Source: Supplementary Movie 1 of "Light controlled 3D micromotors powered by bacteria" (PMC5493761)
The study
The authors 3D-print microscopic structures in SU-8 photoresist on a coverglass, add swimming E. coli, and test how the bacteria and structures interact.

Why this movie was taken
It is part of the basic description of the structures in a bacterial suspension. The field holds 16 identical structures in four groups of four. Each has a central rotor (external radius 7.6 µm) free to turn around a fixed vertical axis, with 15 tilted microchambers in its rim, each sized for one cell body, and four spokes. Around it is a fixed radial ramp carrying barriers, designed to direct cells up towards the rotor. The cells are E. coli HCB437, a smooth-swimming (non-tumbling) strain expressing the red fluorescent protein mRFP1, in motility buffer. The movie starts in bright field and later switches to epifluorescence (shown in grey), where bright signal is mRFP1 in cell bodies. 60x water immersion objective. No clock or scale bar is printed; the frame interval of this file is not stated.

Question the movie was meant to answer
What do the rotors do in the bacterial suspension, and where are the bacteria relative to the microchambers?

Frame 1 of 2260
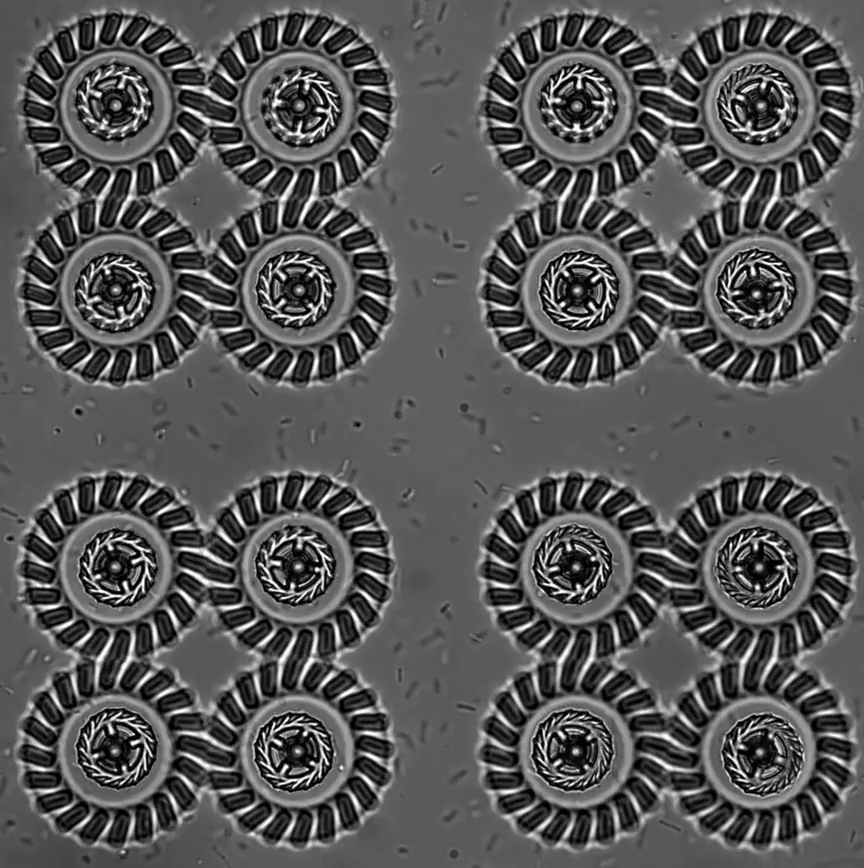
The driving parts here are the *E. coli* cells themselves. Each rod swims by turning its flagellar motors, powered in this species by the proton motive force, so that the filaments bundle behind the body and push it forward. HCB437 lacks the chemotaxis signalling that makes motors reverse, so the cells do not tumble and keep pushing, even against an obstacle. Smooth swimmers are also known to follow solid surfaces, which the ramp and its barriers should exploit to guide cells up to the rotor. A body lodged in a tilted chamber, with its flagella still beating in the fluid outside, would push partly along the rim; up to 15 such cells would add their torques. The experiment asks whether cells fill the chambers and whether this turns the rotors in one direction.

Now the suspension is dilute, with rods scattered in the open fluid between the groups. They point in many directions, with no obvious common alignment, and their contrast varies, probably because they lie at different heights. The spokes sit at different angles from rotor to rotor, as expected if each turns independently, but one frame cannot show rotation or swimming. Chamber occupancy is also unresolved: the polymer edges dominate bright-field contrast and hide any bodies inside, which mRFP1 should later reveal.

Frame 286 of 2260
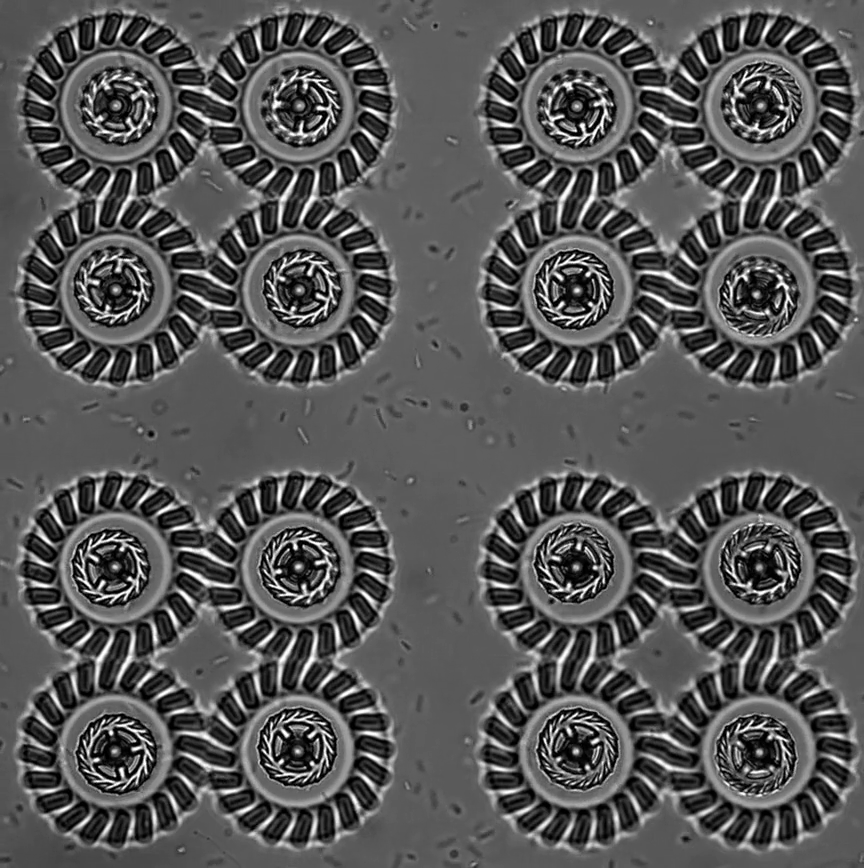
The rotors are working motors: all 16 turn counterclockwise as viewed, and none reverses at any measured step. Each advances about 2.0 to 2.6 degrees per frame, so one turn takes roughly 140 to 180 frames and neighbours drift out of phase. Thermal rotation of a disc this size in water would be slow and in both directions; steady turning of one sign fits swimming cells pushing on a slanted rim, though bodies in the rim cannot yet be seen.

The rotors also shift on their axes and tilt. In most of them the sharply focused part of the rim travels round with the rotor, at the same angle to the spokes each turn. The tilt is therefore built into each rotor or its load, such as unevenly filled chambers or a printing flaw, acting within the clearance around the axis.

Free rods are completely rearranged yet still sparse and variously oriented. Most that move cover distance along their bodies faster than the rotor rim turns, as expected of the cells that would drive it.

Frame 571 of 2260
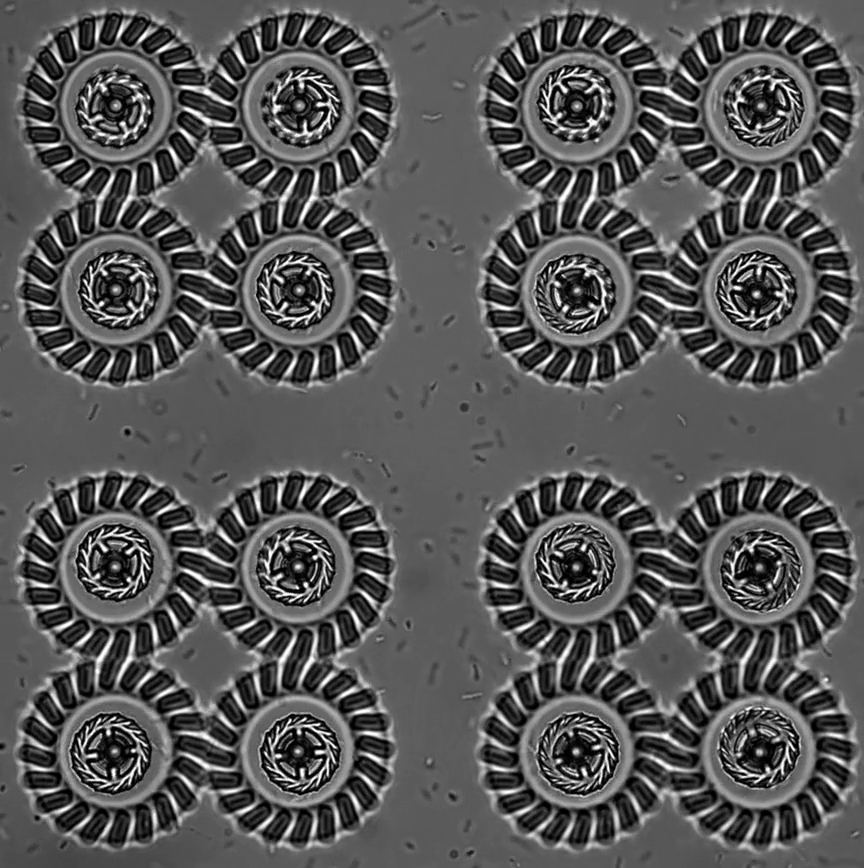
The bacteria are probably still driving the rotors: all 16 keep turning counterclockwise at about 1.9 to 2.6 degrees per frame, with no stall or reversal. Few free rods lie near the rotors at any moment, so such even torque is more easily explained by cells held in the chambers and pushing continuously than by chance collisions. This remains an inference, as bodies in the rim are still hidden.

One rotor changes its wobble. The lower left rotor of the upper right group runs flat until about frame 400, then tips within a fraction of a turn. Afterwards the tipped side keeps travelling round with the rotor, while its speed hardly changes. A cell entering or leaving a chamber, or a slip of the rotor on its axis, could shift its balance this way; neither can be seen. Its right-hand neighbour behaves differently, leaning repeatedly toward the same lower side, well off-centre and then nearly centred again, as if its fixed axis also plays a part.

Free rods have exchanged positions but remain dilute, without obvious crowding on the ramps.

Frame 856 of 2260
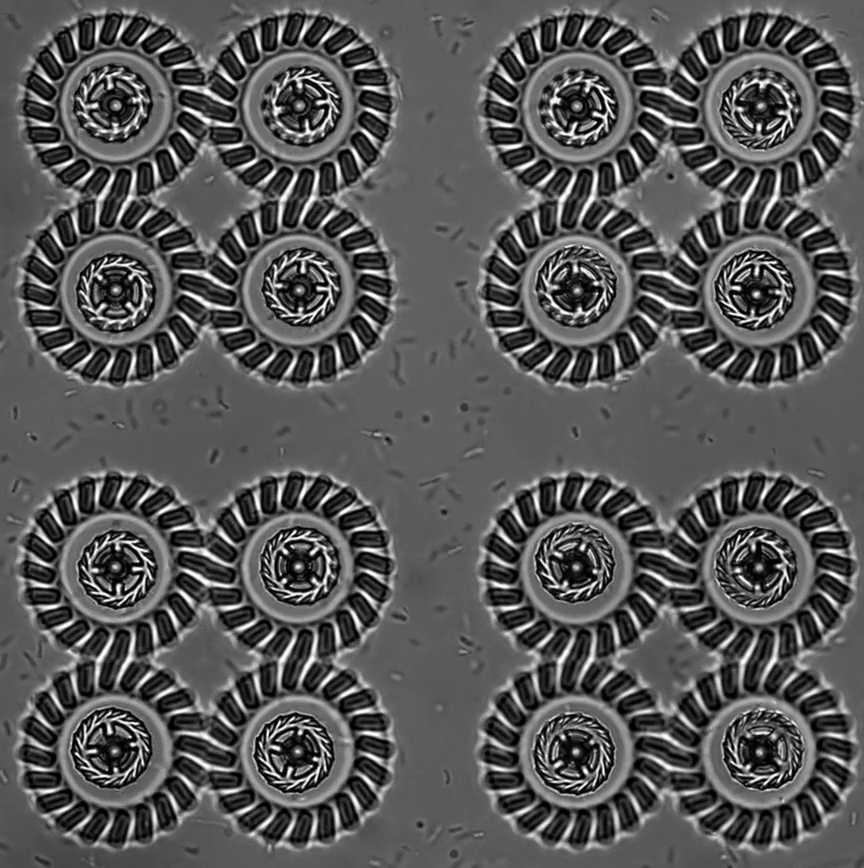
The swimming cells appear to be in a steady working state. All 16 rotors turn counterclockwise at speeds within a few per cent of earlier ones, averaging about 2.2 degrees per frame, so the presumed torque is being sustained. Motility buffer generally does not support growth, so the flagellar motors are probably running on internal reserves and dissolved oxygen, with no obvious exhaustion yet.

Each rotor has its own wobble. Several in the two right-hand groups, and the upper right rotor of the upper left group, stay tilted, and the displaced side goes round once per turn; those in the lower left group stay comparatively centred. For most rotors the tilt keeps the same size and the same angle to the spokes over the turns so far, which fits a flaw in the rotor or a stable set of empty chambers or weak cells, and argues against frequent exchange of cells. The upper right group's lower right rotor is an exception: it leans mainly toward one fixed side, so its axis may be at fault.

Free rods have again rearranged without crowding the ramps. Chamber occupancy still cannot be read.

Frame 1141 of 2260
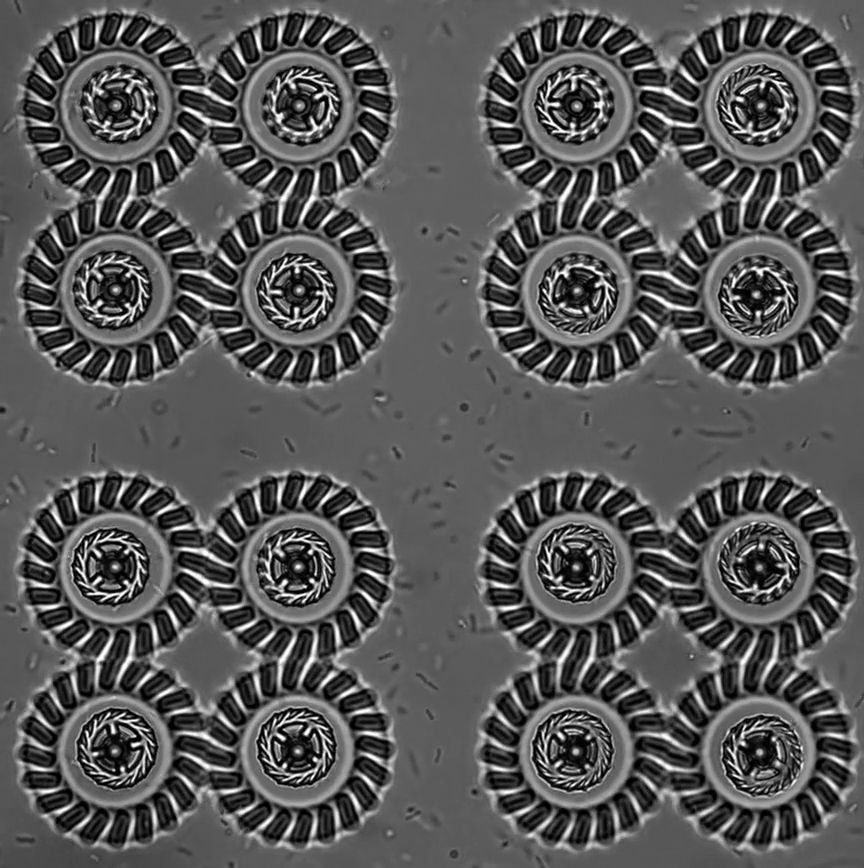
The rotors keep turning counterclockwise without visible fatigue, still averaging about 2.2 degrees per frame, and their wobble is regular. In the upper right group, the lower left rotor carries its tipped, sharply focused side round once per turn, about every 180 frames, always at the same angle to its spokes. A lasting asymmetry carried by the rotor, such as the same empty chambers or weak cells, or a flaw in the part, explains this better than cells frequently entering and leaving. Lower left rotors stay comparatively centred.

In the open channel between the right-hand groups, an unusually long rod of roughly 8 µm, probably an undivided cell or a pair still joined, advances about three rotor radii along its long axis over some 75 frames. Rods beside it move in other directions or hardly at all, so it is probably swimming rather than carried by flow. A body this long would probably not fit a chamber sized for one normal cell.

Chamber occupancy remains unresolved.

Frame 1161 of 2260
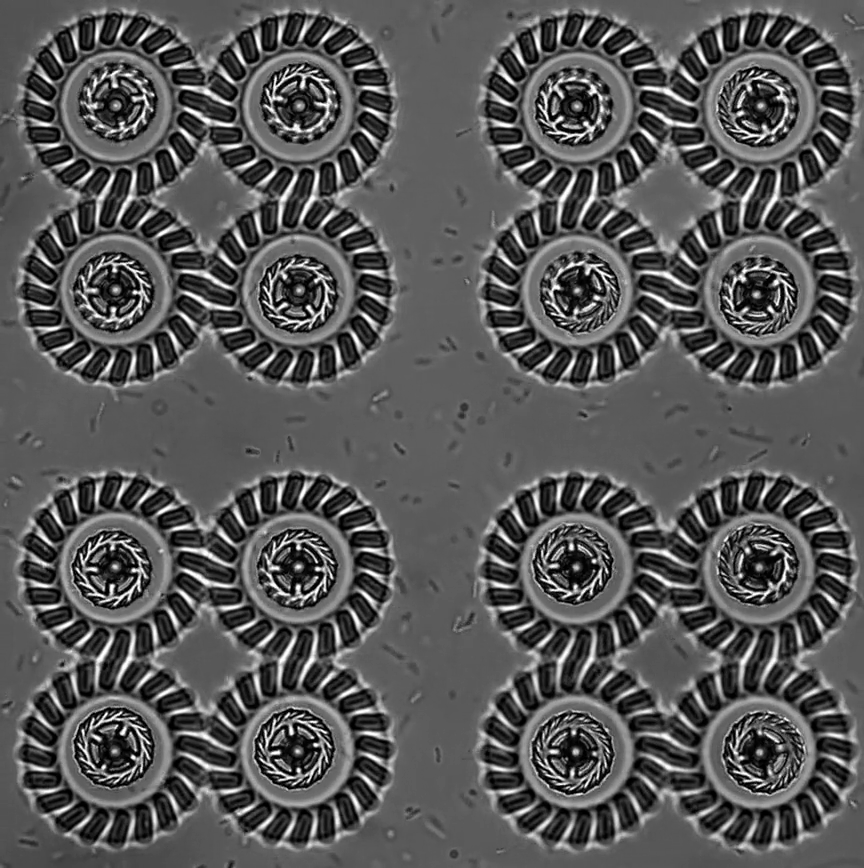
Over this short interval every rotor makes the same kind of move: all 16 advance counterclockwise as viewed, by about 39 to 54 degrees, or roughly 2 to 2.7 degrees per frame. The upper right group's lower left rotor carries its tipped side from lower left toward lower right, and its diagonal neighbour from the top toward the left, so the tilt moves with the rotor. A shared direction in all rotors argues against thermal motion and fits chambers that make every captured cell push the same way along the rim, although cells in the chambers are still unseen.

The long cell in the channel advances a further 6 µm along its axis, about 0.8 rotor radius, while some nearby rods hardly move. Self-propulsion is therefore more likely than flow, and those slower rods may be stuck or poorly motile. Its speed, about 0.3 µm per frame, is close to that of the rotor rims, so a rim moves nearly as fast as a cell swims.

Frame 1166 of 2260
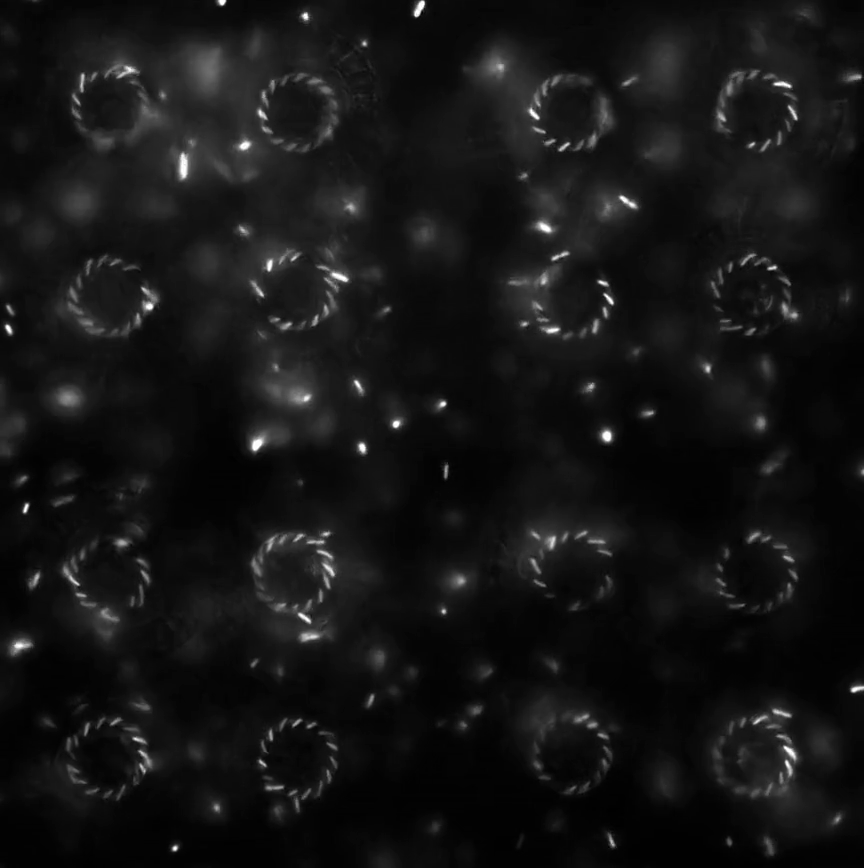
The rotors turn out to be loaded with bacteria. With the switch to epifluorescence, mRFP1 shows cell bodies spaced around the rim of all 16 rotors, generally one rod per chamber position and all slanted the same way. This was presumably already so before the switch, with the polymer edges hiding the cells. Their slant fits the counterclockwise turning seen earlier: a body lodged with its inner end forward would push the rim that way, and many such pushes would add up. The flagella are not labelled, so this head-first posture remains an inference.

Filling is high but uneven. The strongly wobbling lower left rotor of the upper right group has a gap in its upper rim, which supports empty chambers as a source of imbalance, although tilt can also dim cells by defocus. A few rods stick out at rims or lie beside them, perhaps late arrivals near occupied chambers. Many other cells remain free at various heights.

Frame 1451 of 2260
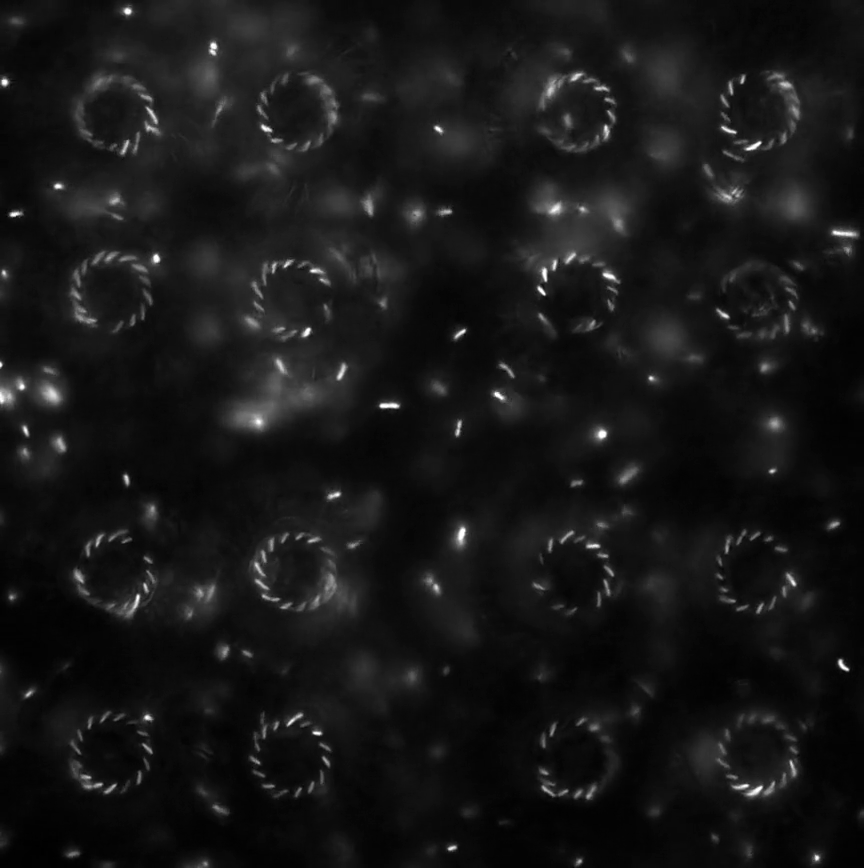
Most captured cells stay in place and keep working. All 16 rims continue counterclockwise at about 2.1 degrees per frame, about one and a half to two turns here, and the same mRFP1 bodies and the same gaps come round each time. About nine in ten chambers are filled: several rotors carry all 15 cells, the emptiest about 11. In the upper right group's lower left rotor, the run of about four empty chambers travels with the rim, so the gap is real and not only defocus.

Residence is long but not absolute. Near frame 1400 a cell in the lower right group's lower left rotor tips outward and leaves, and its chamber stays empty. Smooth-swimming mutants elsewhere can back out of traps by rolling the flagellar bundle to the other end (PMC7326100), which may apply here.

Other rods stay outside occupied rims. At the lower left group's lower left rotor, a body sits at the same place beside the rim while the chambers slide past, probably held by the fixed ramp.

In the open centre, a few free cells move little while slowly reorienting, so they are probably non-motile or stuck.

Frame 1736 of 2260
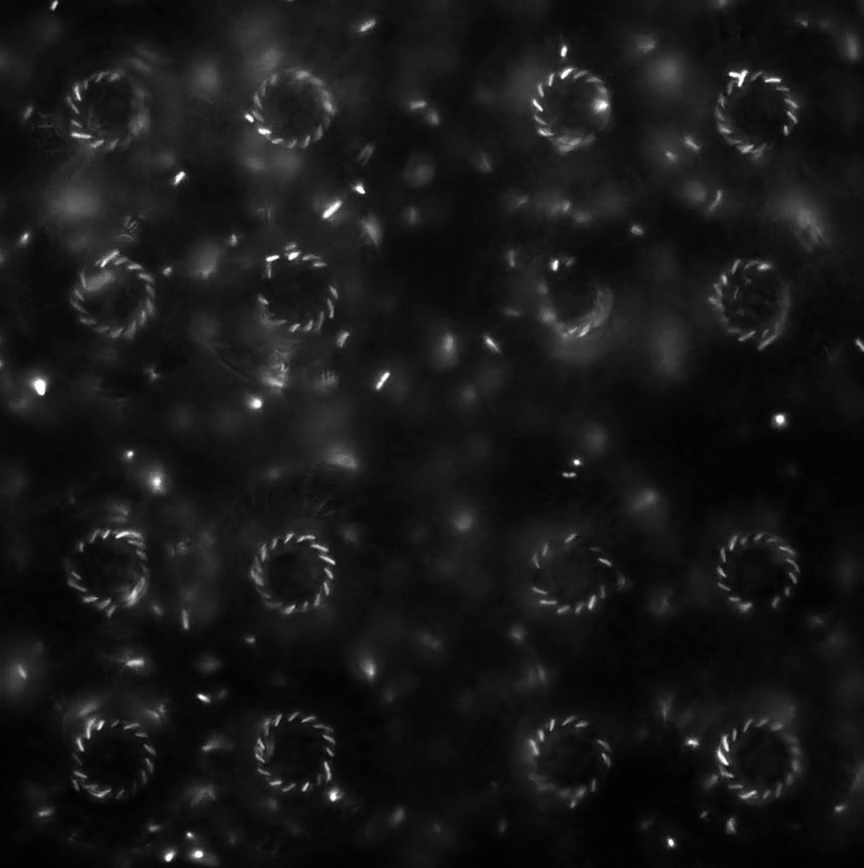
The rotors remain fully engaged: mRFP1 marks bodies with the same slant around all 16 rims, and every rim keeps turning counterclockwise at about 1.7 to 2.6 degrees per frame. Nearly all resolved cells can be followed in the same chamber throughout. One is lost: in the lower right group's upper left rotor, a body lies across its chamber mouth for some tens of frames and leaves near frame 1540, and the chamber stays empty.

The upper right group's lower left rotor tips more steeply from about frame 1640, until one side of its rim is too defocused to count. Its empty chambers keep the same place in the rotor, and no departure is seen that would explain the change, so a shift of the rotor on its axis is as likely as a change of thrust.

New rods now lie across or beside a few rims, for instance at the top of the upper right group's upper right rotor, so cells still reach rotors with few vacancies.

In the open centre, one bright rod drifts less than a rotor radius while slowly turning, closer to passive drift than swimming.

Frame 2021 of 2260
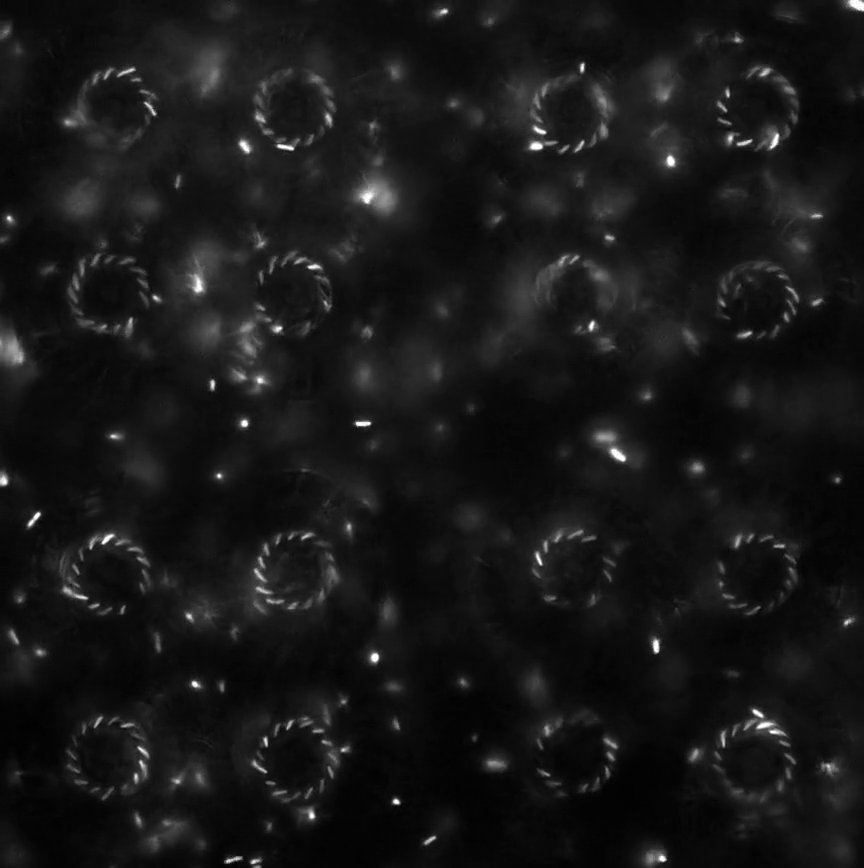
The captured cells mostly hold their places and the rotors keep working, turning counterclockwise at about 1.6 to 2.5 degrees per frame. The upper right group's lower left rotor stays tipped, and its focused side and its empty chambers go round with it.

Chambers do exchange with the suspension, though rarely. From about frame 1737 a bright cell in the upper left group's lower right rotor slides out of its chamber, lies along the rim over its neighbour, and is gone by about frame 1770, leaving a gap. At about the same time a vacant chamber in the lower left group's upper left rotor appears to fill, so loading probably still continues at a low rate.

Other cells reach occupied rims without staying. The rods across the top of the upper right group's upper right rotor are gone, while the upper left group's upper right rotor gains a rod along its lower rim after others came and went.

Below the upper left group's lower right rotor, a small, changing cluster recurs along the ramp. Barriers may be collecting cells there, or some may be stuck. A bright body near the left edge slowly drifts and blurs, probably non-motile.

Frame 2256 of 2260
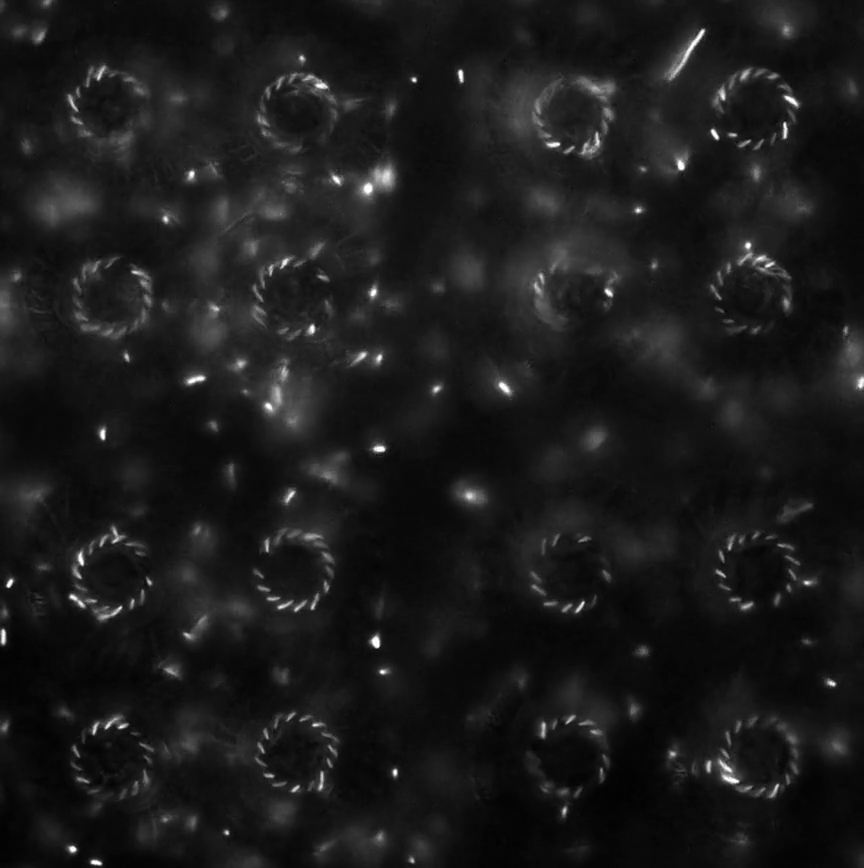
The rotors finish the movie still loaded and turning counterclockwise, at about 2.0 degrees per frame on average. That is some 8% below their bright-field speed; the slowest, the upper right group's upper left rotor, has lost nearly a fifth. Failing energy reserves, damage by the excitation light or weaker cells could cause this; few cells have left, so emptying is not the main reason.

Two more residents leave here, a bright cell of the upper right group's lower left rotor near frame 2090 and one of the lower left group's upper right rotor near frame 2105. The great majority of chambers still hold the cell they held when fluorescence began, after about six turns. A rod beside the upper left group's lower left rotor stays near the same spot, then goes; it was probably held by the fixed ramp rather than carried by the rim.

Filaments, probably cells that failed to divide, are too long for the chambers. One in the upper left group slowly pivots and drifts before tilting out of focus, suggesting weak propulsion. Another, about 12 µm long in the upper right group, advances more than three rotor radii along its axis in under 50 frames, so it swims faster than the rims turn yet cannot serve as a motor.

